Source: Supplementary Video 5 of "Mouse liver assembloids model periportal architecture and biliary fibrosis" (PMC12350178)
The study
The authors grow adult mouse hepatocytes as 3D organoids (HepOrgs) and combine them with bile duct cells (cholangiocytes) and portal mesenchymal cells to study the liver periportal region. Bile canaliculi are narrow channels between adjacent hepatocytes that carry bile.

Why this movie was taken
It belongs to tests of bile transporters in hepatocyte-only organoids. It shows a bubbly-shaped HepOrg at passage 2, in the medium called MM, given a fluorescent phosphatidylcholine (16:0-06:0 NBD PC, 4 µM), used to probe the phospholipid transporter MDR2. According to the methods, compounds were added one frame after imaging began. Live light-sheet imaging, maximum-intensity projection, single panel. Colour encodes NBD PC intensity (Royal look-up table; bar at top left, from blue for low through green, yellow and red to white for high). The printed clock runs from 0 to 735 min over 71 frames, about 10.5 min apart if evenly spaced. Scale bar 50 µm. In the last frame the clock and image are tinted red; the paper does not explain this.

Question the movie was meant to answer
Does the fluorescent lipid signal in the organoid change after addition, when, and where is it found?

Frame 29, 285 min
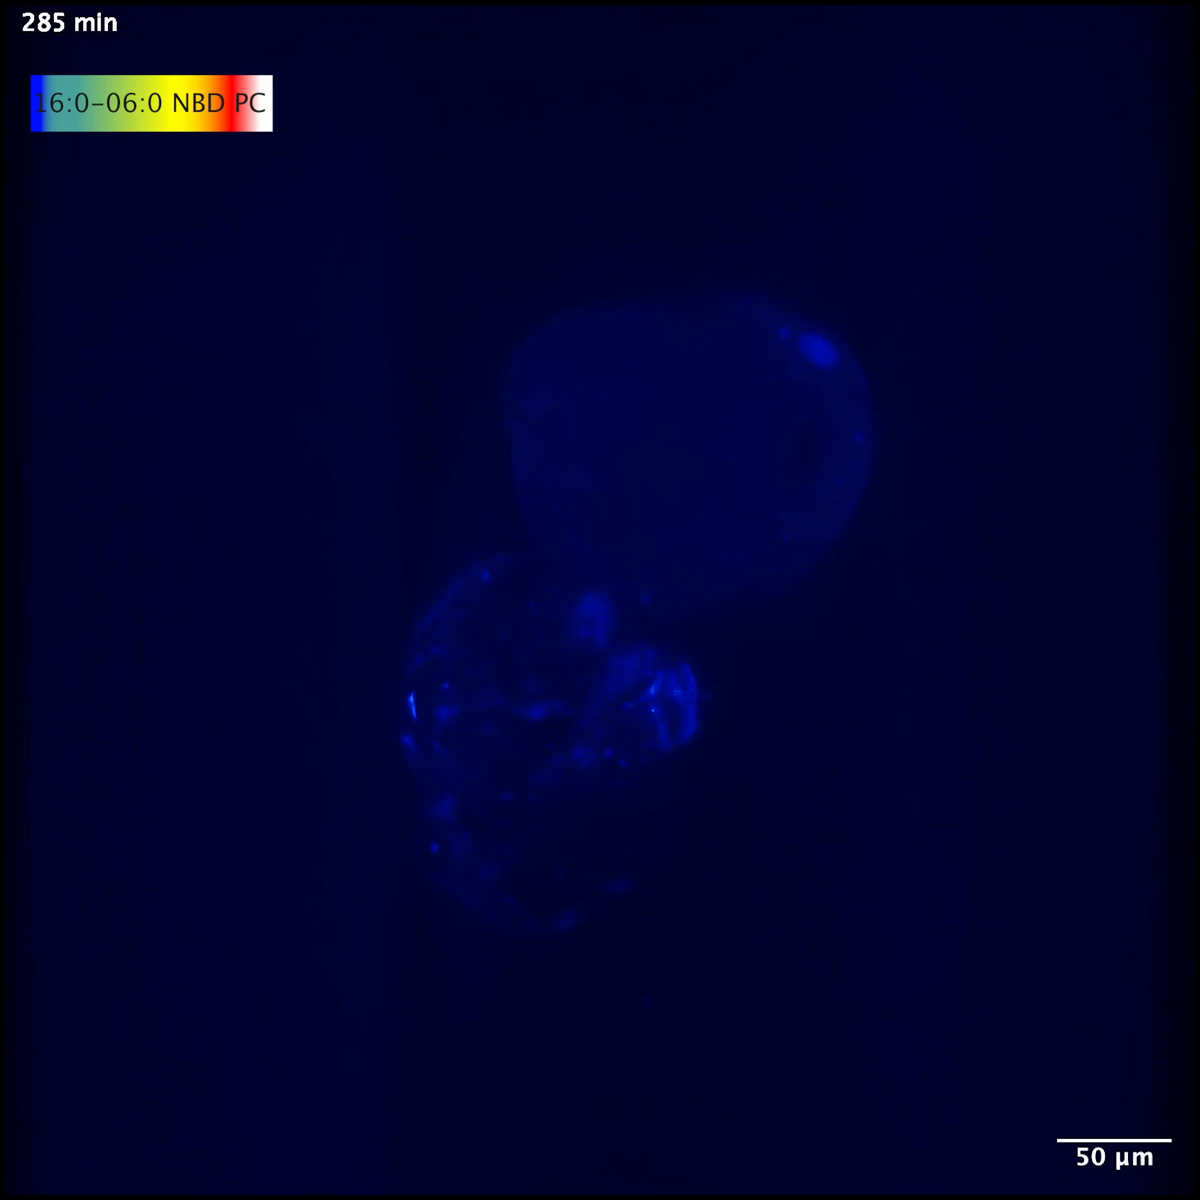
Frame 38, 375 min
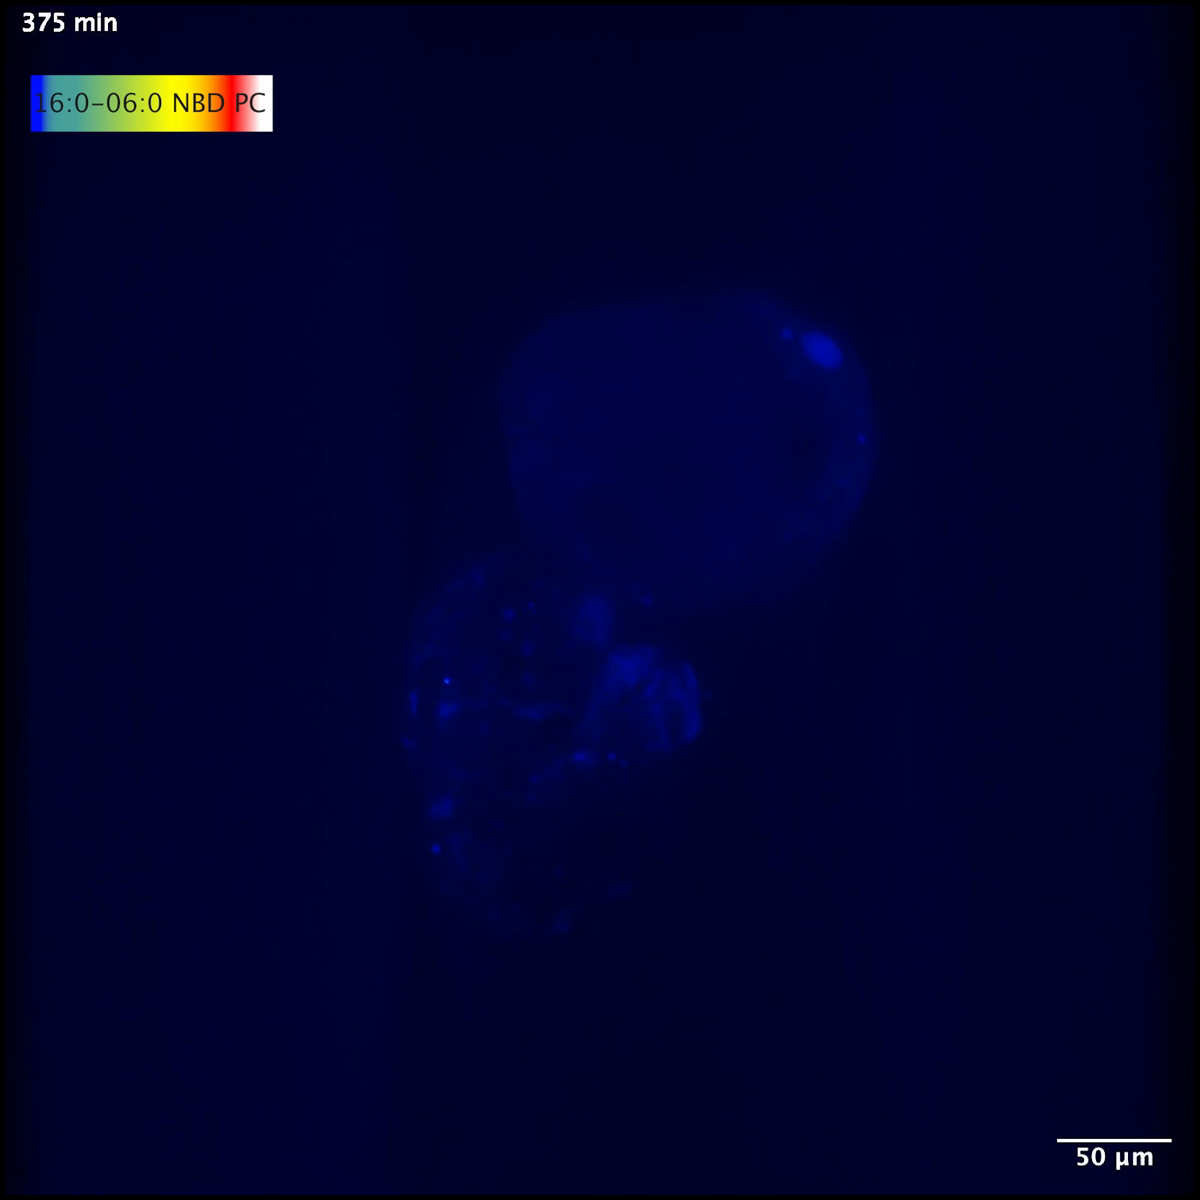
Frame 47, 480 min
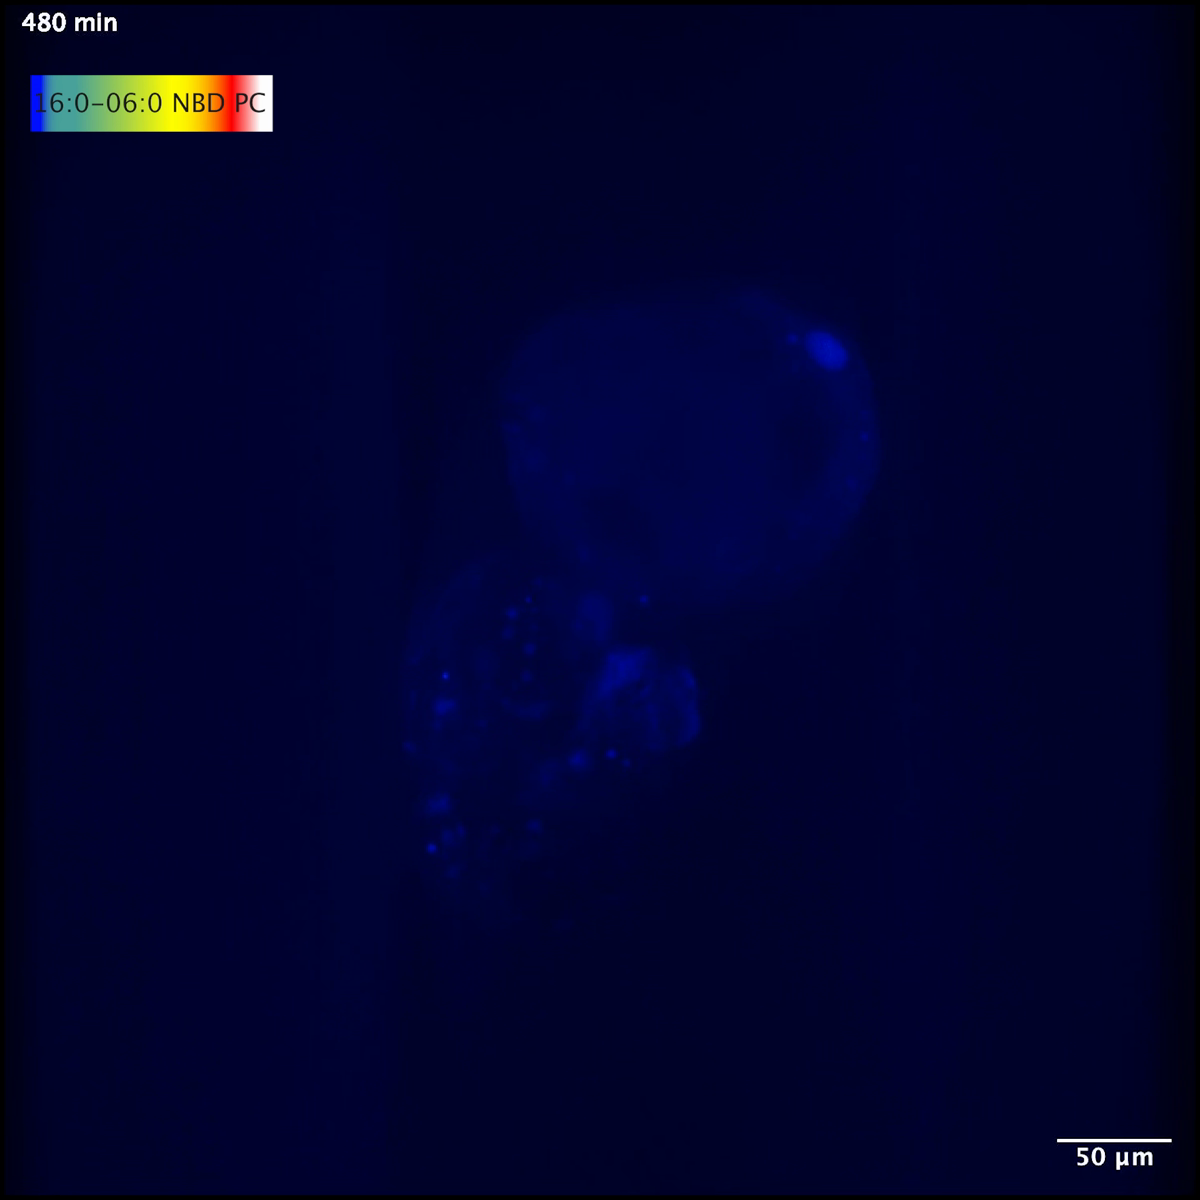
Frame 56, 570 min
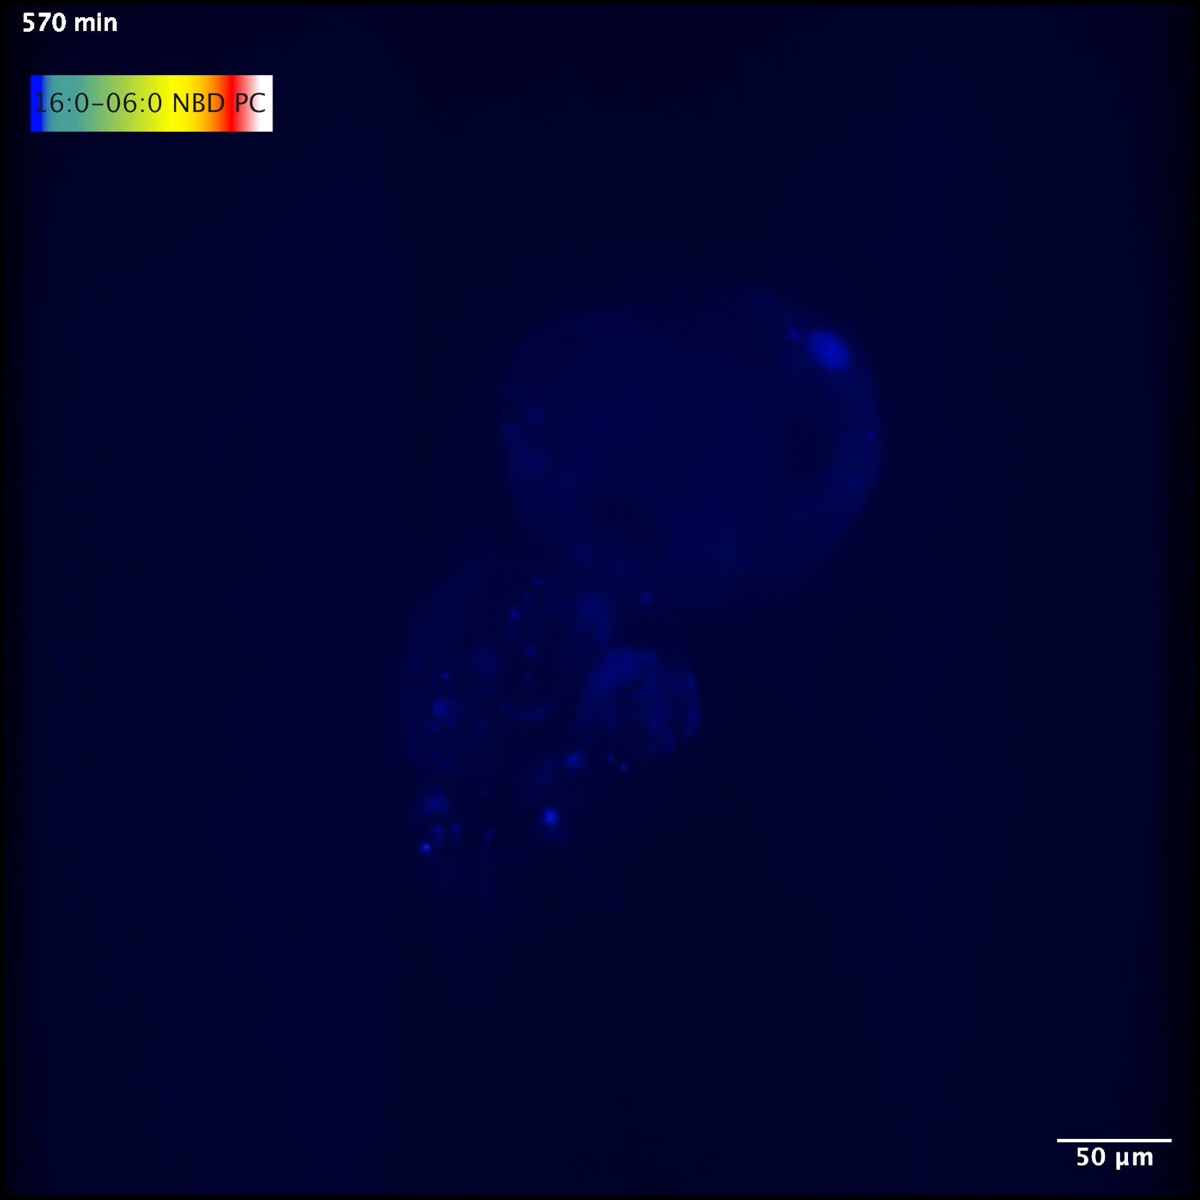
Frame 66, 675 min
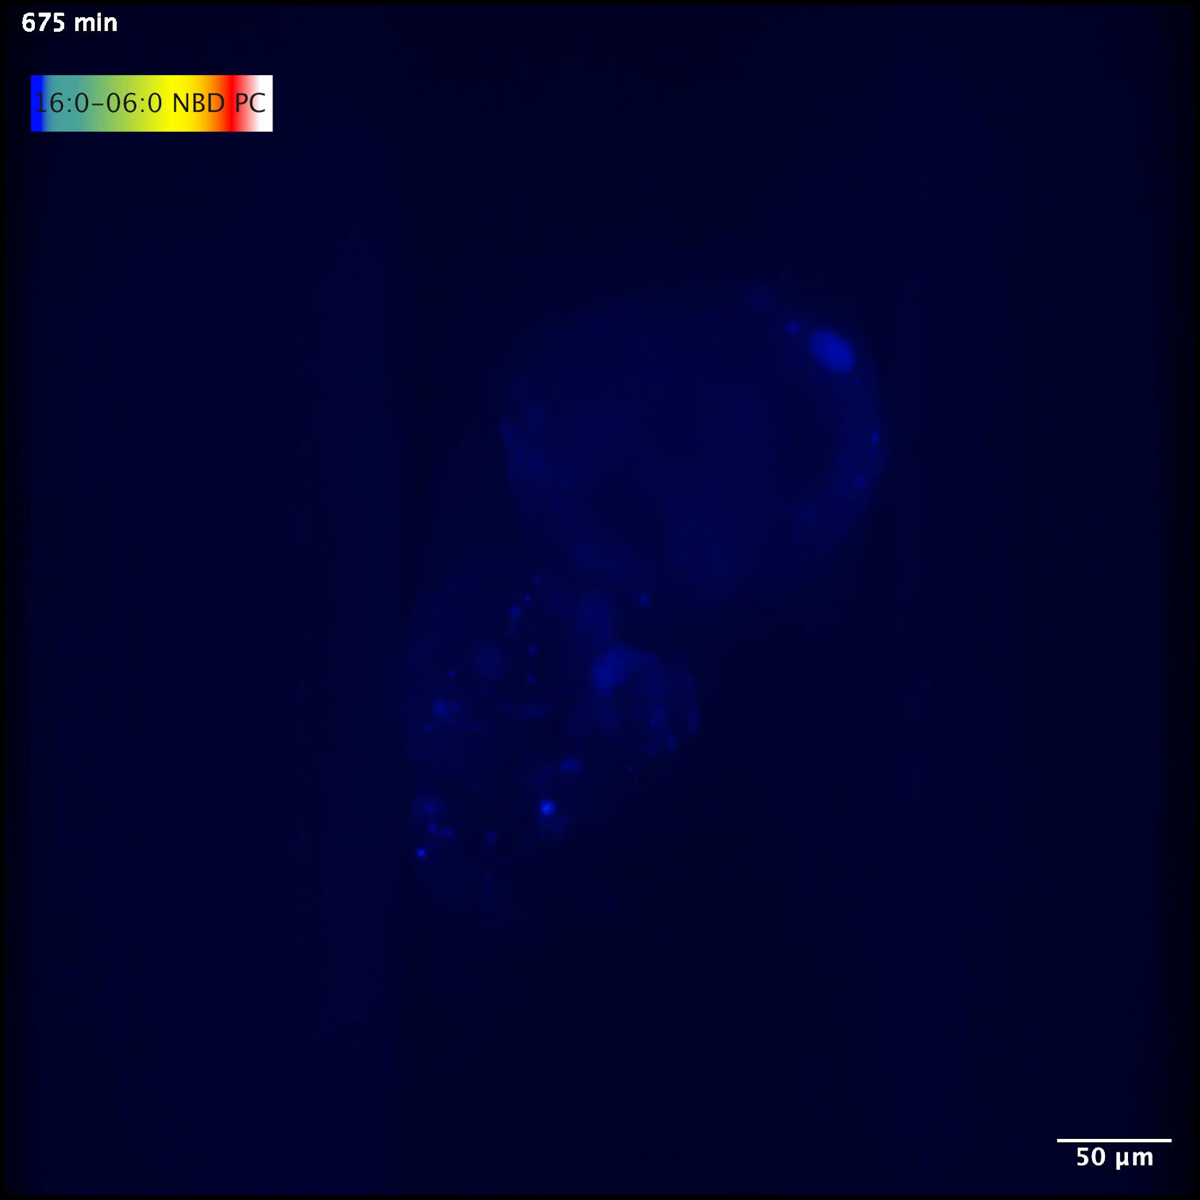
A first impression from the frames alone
A dark, lens-shaped pocket becomes clear under the smooth lobe's outer wall while that wall moves outward. Seen: at the peak the smooth lobe looks nearly even, but from about 270-345 min a dark oval area stands out between its body and outer wall and becomes increasingly distinct to 690 min. Over the later part of this interval the outer wall moves out by about 5 µm, already noted, but the pocket was not described. Inference: local fluid secretion may be opening or enlarging a lumen, or the wall may be separating from the cell mass, which would make this more than general flattening. Alternative: the pocket was always there and only became visible as diffuse probe signal cleared.

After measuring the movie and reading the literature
Dark patch inside organoid unmasked, then widens
In one liver organoid, a dark oval just inside the wall is faintly present before dye is added, is hidden while the dye is bright, reappears as the dye clears, and then looks wider as the nearby wall shifts outward; nothing shows that it is a fluid-filled cavity, and it lies close to stained nuclei.

What decides this finding could not be tested: single planes, later nuclear and actin images, and a second lipid movie are not supplied. Everything below is one organoid in one projection.

The upper, smooth lobe takes up little probe and resembles the paper's ball type, although the movie is labelled bubbly. The first reader saw a dark lens open beneath its outer wall. The dark area is real, but it does not first arise at 270 min. A faint dip is there in both images before uptake, frames 1 and 3. It is invisible at the peak and returns from about frames 13-16. Its depth follows the fading of the wall (r = -0.91, 13 images) and then stays between 9.4 and 12.2 levels, with a weak rise. Unmasking is the simplest reading, and both dark ovals in the lobe emerge this way.

The later part seems to be more than unmasking in one of the two ovals. With the wall's brightness nearly steady, the pocket's width on its central ray goes from about 15 to 25 µm while the wall, nearly constant in thickness, moves outward 4-5 µm. Moving the wall profile as a rigid piece accounts for most of the change. The second oval does not keep growing, and a junction spot stays put. Against this, the pocket measured about 18 µm before the probe, so part of the later gain may be masking wearing off; one of three rows barely widens; the inner boundary is noisy; and parts of the interior also move right.

A lumen filling with fluid is not shown. The lobe's projected area does not increase; its top retreats while its right side advances, which fits reshaping or turning. The paper's still of this organoid places a nuclear cluster over or beside the site, and brightfield shows no clear cavity. I aligned these by eye, at low resolution and early time. Nuclei and weakly labelled cells would also look dark.

The paper reports enlarged apical lumens in ball HepOrgs, so a lumen remains possible, but it does not describe this pocket; its stills end at 64 min. Pressure-driven dilation and lumen growth are known elsewhere. None of four other movies showed it by eye, with different dyes.

I conclude that a dark region already present was unmasked, then probably widened locally as one wall sector moved. Cause and content are undecided; the actin and nuclear planes the authors recorded could settle it.

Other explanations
Rotation or reshaping of a non-spherical lobe, exposing more of a fixed dark volume (about 0.25 alone; overlaps the leading guess): for, top retreats while right side advances at constant area, patch and part of the interior move right; against, junction spot is stationary and wall thickness is kept.
Lumen opening or enlarging by secretion (about 0.15-0.2): for, local widening with outward wall shift, and ball-type HepOrgs have enlarged apical lumens; against, no labelled lumen there, no rise in projected lobe area, nuclei close by. Untested by z-planes or inhibitors.
Wall separating from the cell mass (about 0.05): would give the same profile; no gap is resolved in a projection.
Fixed geometry with clearing only (about 0.15 for the late part): explains frames 10-27; against, outer boundary and wall edge shift together and the early-to-late change does not scale with cleared signal (R2 about 0), though that fit is dominated by the wall and does not exclude a clearing share at the inner boundary.
Stage drift: against, junction spot tracks within about 1 px end to end (within about 3 px in cruder centroids).

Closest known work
Nearest opened: PMC12350178 (source): same organoid, and ball-type HepOrgs with enlarged lumens, static; no pocket time course. PMC10481669 (opened, passages): hepatocyte canaliculi dilate and form rosettes under DCA or raised pressure in cells and organoids; there the lumens are labelled and stimulated. PMC12238380 (opened, passages): lumen growth and fusion under hydrostatic pressure in MDCK and pancreatic spheres; other cells, lumens resolved. Abstracts only, not opened: PMC9930133, PMC4867683. What is left as new is only one unlabelled dark region that widens in projection in one ball-like lobe.

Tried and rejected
Drift as the cause of wall motion. Clearing alone as the cause of the late boundary shift (with the limit stated). Whole-lobe swelling (area flat). Block tracking of the interior was inconsistent: pocket inner side -3.2, body +6.7, body2 +11.8 px in x. Pocket areas in frames 1-27 are too threshold sensitive to use. A fixed-threshold slope test crashed on the dim first frame and was not rerun (only its picture was used). Two first crops of Extended Data Fig. 6 missed panel d.

